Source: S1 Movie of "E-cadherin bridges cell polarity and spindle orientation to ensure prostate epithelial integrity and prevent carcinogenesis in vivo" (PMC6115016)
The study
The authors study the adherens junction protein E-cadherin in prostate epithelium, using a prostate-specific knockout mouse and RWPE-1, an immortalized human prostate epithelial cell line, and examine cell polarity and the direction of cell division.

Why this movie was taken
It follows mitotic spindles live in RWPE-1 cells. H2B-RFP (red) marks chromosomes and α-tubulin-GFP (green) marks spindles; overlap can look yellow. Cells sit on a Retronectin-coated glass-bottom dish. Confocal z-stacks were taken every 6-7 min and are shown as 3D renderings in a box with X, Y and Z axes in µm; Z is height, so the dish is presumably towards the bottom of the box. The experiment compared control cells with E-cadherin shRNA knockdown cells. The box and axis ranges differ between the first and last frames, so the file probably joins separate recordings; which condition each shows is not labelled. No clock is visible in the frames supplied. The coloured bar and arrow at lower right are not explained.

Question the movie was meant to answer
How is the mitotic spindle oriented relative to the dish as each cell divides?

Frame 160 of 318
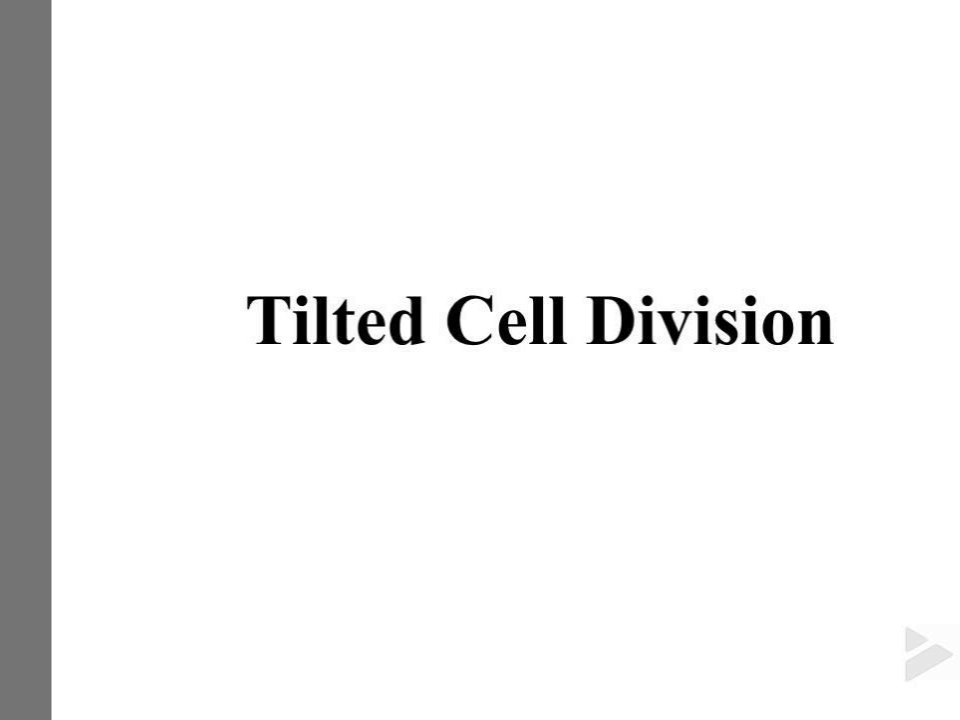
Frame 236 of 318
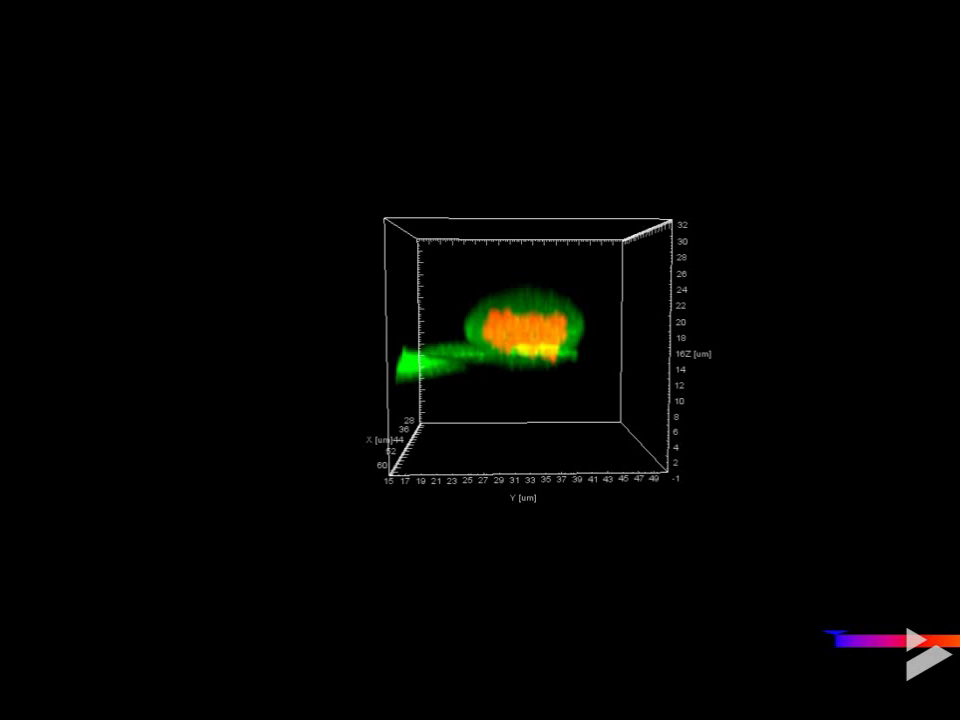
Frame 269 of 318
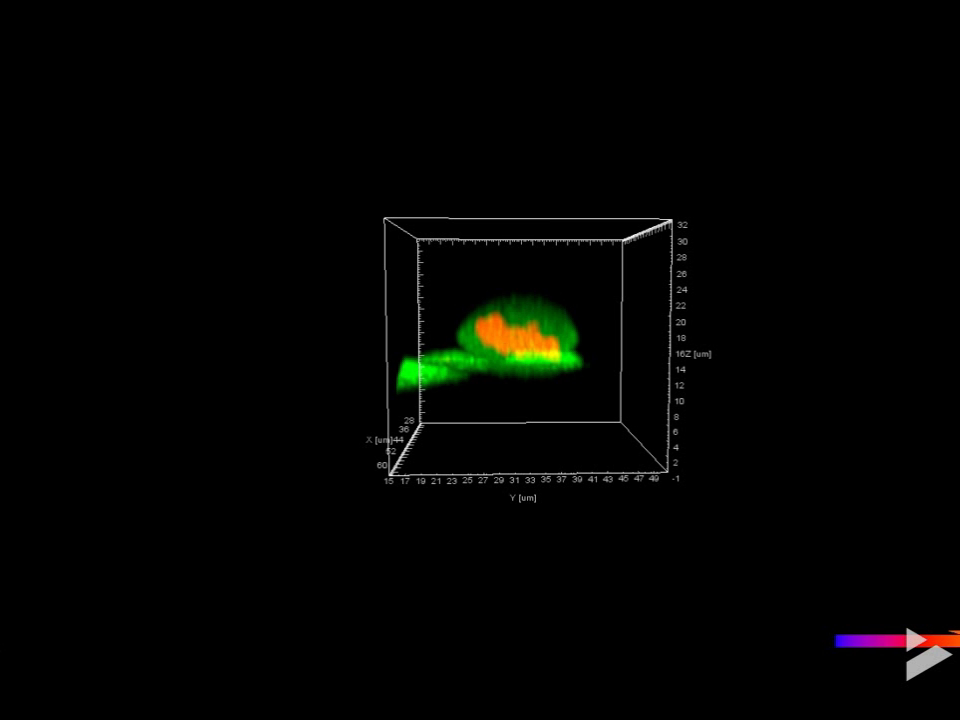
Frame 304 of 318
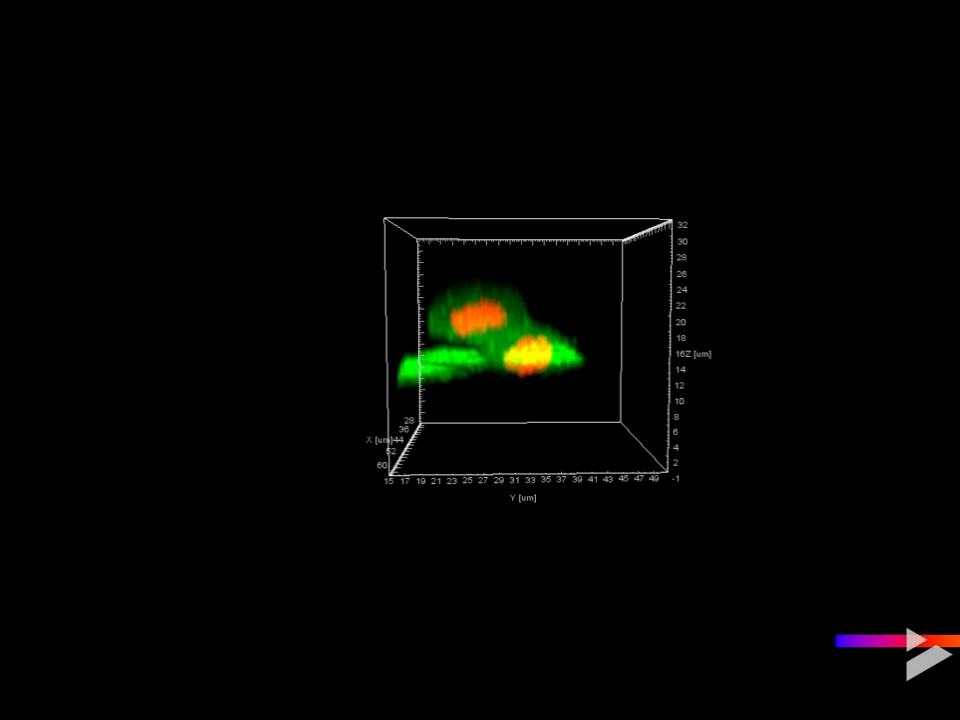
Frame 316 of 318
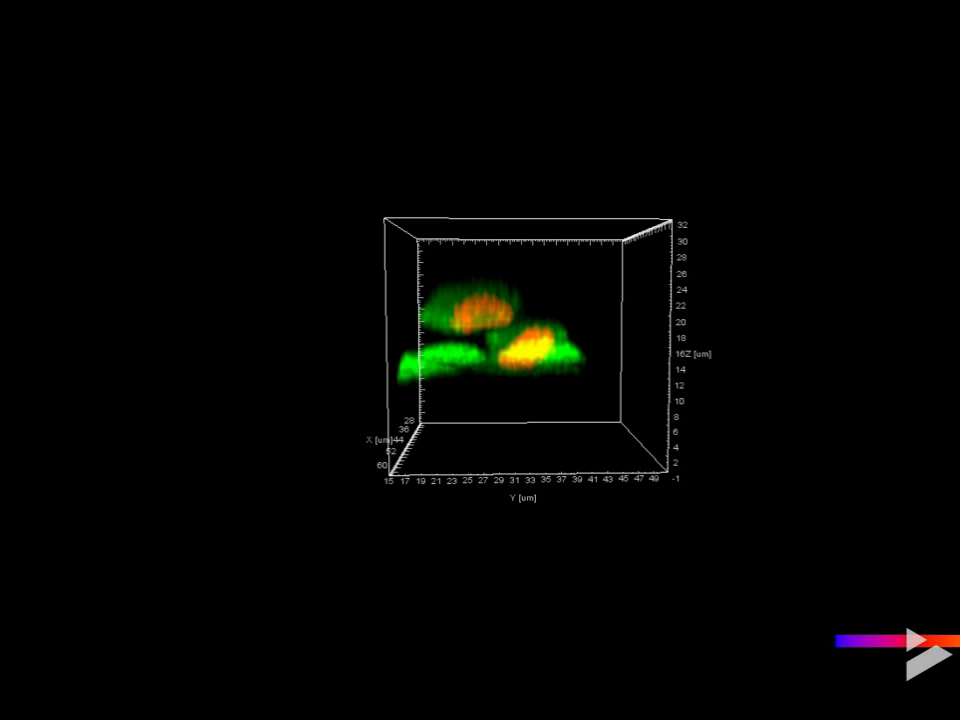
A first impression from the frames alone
Metaphase plate rocks through level and reverses its lean just before anaphase. Seen: the band leans down away from the process (268-275), is nearly level by 288, and leans the opposite way by 302. A similar earlier lean at 240 was followed by partial levelling. The band stays similarly long and does not clearly thicken when level, which favours true rocking over a tilted plate turning about the vertical, since that should look thicker midway. Inference: the spindle is held by weak or alternating cortical forces, and the side receiving the upper daughter is decided late. The planar cell stayed near vertical but was watched for fewer stacks.

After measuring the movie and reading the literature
Chromosome plate swings through level before tilted division
In one human prostate cell, the band of lined-up chromosomes swung from leaning one way to leaning the other over about 40 minutes, and the cell then divided with one daughter raised on the side the new lean faced; the only other dividing cell in the film drifted in a smaller but similar way.

What cannot be tested comes first: there is one tilted division, one horizontal division, no other movie, no label of condition and no marker for cortical forces. No claim about E-cadherin can be drawn from this clip.

The observation itself holds, in 1 of 1 tilted division. Twelve separate stacks precede anaphase. The chromosome band leans down to the right by 17-21 degrees in stacks 262-274, by 8-10 degrees in 281-286, then leans the other way by 6 and 18 degrees in the last two stacks. This is a 39 degree swing in 36-42 minutes with a fixed rendering box. It is one slow reversal, not repeated rocking; the earlier change at 240 is within the general jitter, while the band is thick.

Could a constant tilt merely turn about the vertical? My first simulation tried only one turning direction. With both, a plate thinner than about 2 micrometres could pass unnoticed; thicker plates should look at least 32 pixels wide at the crossing, against 29-30 seen. Since the band is already 29-31 pixels wide at full lean, where that model shows it edge-on, its thickness fits about 20-22 pixels and the model fails. The plate truly passed near level, give or take some hidden depth tilt.

The cell outline turned by only 2 degrees, though its top shifted slightly the same way as the spindle, so some rolling of the cell is not excluded. The daughters kept the new lean and the upper one rose on the side the last plate faced, but the line between them is 19-36 degrees beyond the plate normal. Later movement therefore contributed.

The horizontal cell counts against anything special: it also crosses neutral, spanning 16 degrees over five stacks, a range exceeded in only 3 of 9 overlapping windows of the tilted cell.

By the paper's tissue cut-off of 15 degrees, this cell's projected spindle would be classed vertical in 7 of 12 stacks and tilted in 5, then tilted after anaphase. The paper notes varied angles in prometaphase and pools metaphase and telophase angles, without a time trace or a reversal; 19 of 145 control telophases are tilted too.

The behaviour is familiar. HeLa spindles rock and rotate in z, some in controls; fly wing disc metaphase angles do not predict division; epidermal axes stay open after metaphase. Loose anchoring through E-cadherin and LGN is plausible but untested. What is left as new is one measured reversal in one RWPE-1 cell. Angle traces from the authors' control and knockdown recordings would decide whether it matters.

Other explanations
1. Constant tilt turning about the vertical. My first simulation tested only one turning direction; both were run in a check. At the crossing it predicts 32-69 px if the plate is at least 15 px (about 2 um) thick, against 29-30 seen. Against my reading: for a 5-10 px plate (0.7-1.4 um) the predicted range starts at 21-38 px, so some settings fit. But the band is already 29-31 px wide when fully leaning (274, 297), where this model has it edge-on and needs about 20-22 px thickness; at 22 px it predicts 40-63 px. About 5%.
2. Rendering or camera turn, repeated frames: box fixed after 257, repeats counted out. About 2%.
3. Whole-cell rolling: dome orientation moves 2 deg for a 39 deg plate swing, against it; the apex shift with the plate is for it, or for the spindle pushing the cap; a smooth dome could also roll unseen. About 25%; would change the cause, not the swing.
4. Chromosomes still gathering: plausible in 236-268, not for 274-297. About 10% for the reversal.
5. Ordinary wobble common to both cells: horizontal cell spans 10.7 deg over four metaphase stacks and 16 deg over five with anaphase. Overlapping tilted-cell windows exceed these in 5 of 10 and 3 of 9 cases. Its swing is larger only at the end, and Z-stretch may hide lean in the horizontal cell. About 50%; compatible with the best explanation.
6. Long delay or light stress: at least 12 pre-anaphase stacks (66-77 min) versus 4, but recordings start at arbitrary times. About 30%; compatible.

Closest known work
All opened as passages, not whole papers.
Nearest: PMC4619738: HeLa spindles rock and rotate in z, with delay, after BAG3/HSPB8 depletion; about 20% of control cells rock. Same kind of movement; differs in cell and gene.
PMC4958339: wild-type fly wing disc spindle angles vary widely in metaphase and do not reliably predict division orientation until anaphase.
PMC6959978: epidermal division axes uncommitted beyond metaphase, corrected in telophase; junction proteins required. Later stage.
PMC5216124: E-cadherin recruits LGN and lengthens microtubule contacts; no reversal in passages read.
PMC5839792: Xenopus spindles rotate then oscillate before anaphase, in x-y. PMC4949487: adhesion changes anaphase tilt. PMC151436 was not available.
Left as new: a measured lean reversal through upright in one RWPE-1 cell, with the raised daughter on the new side.

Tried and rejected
First red mask included axis lines; replaced. Timeline bar crop showed nothing usable. Poles not visible in amplified green. First constant-tilt simulation covered only one turning direction; rerun with both directions, two diameters, two camera heights and five thicknesses, which weakened but did not reverse the exclusion. Dome orientation tested against plate angle. A search for E-cadherin loss with live z-rotation found no match, which is weak evidence of absence.

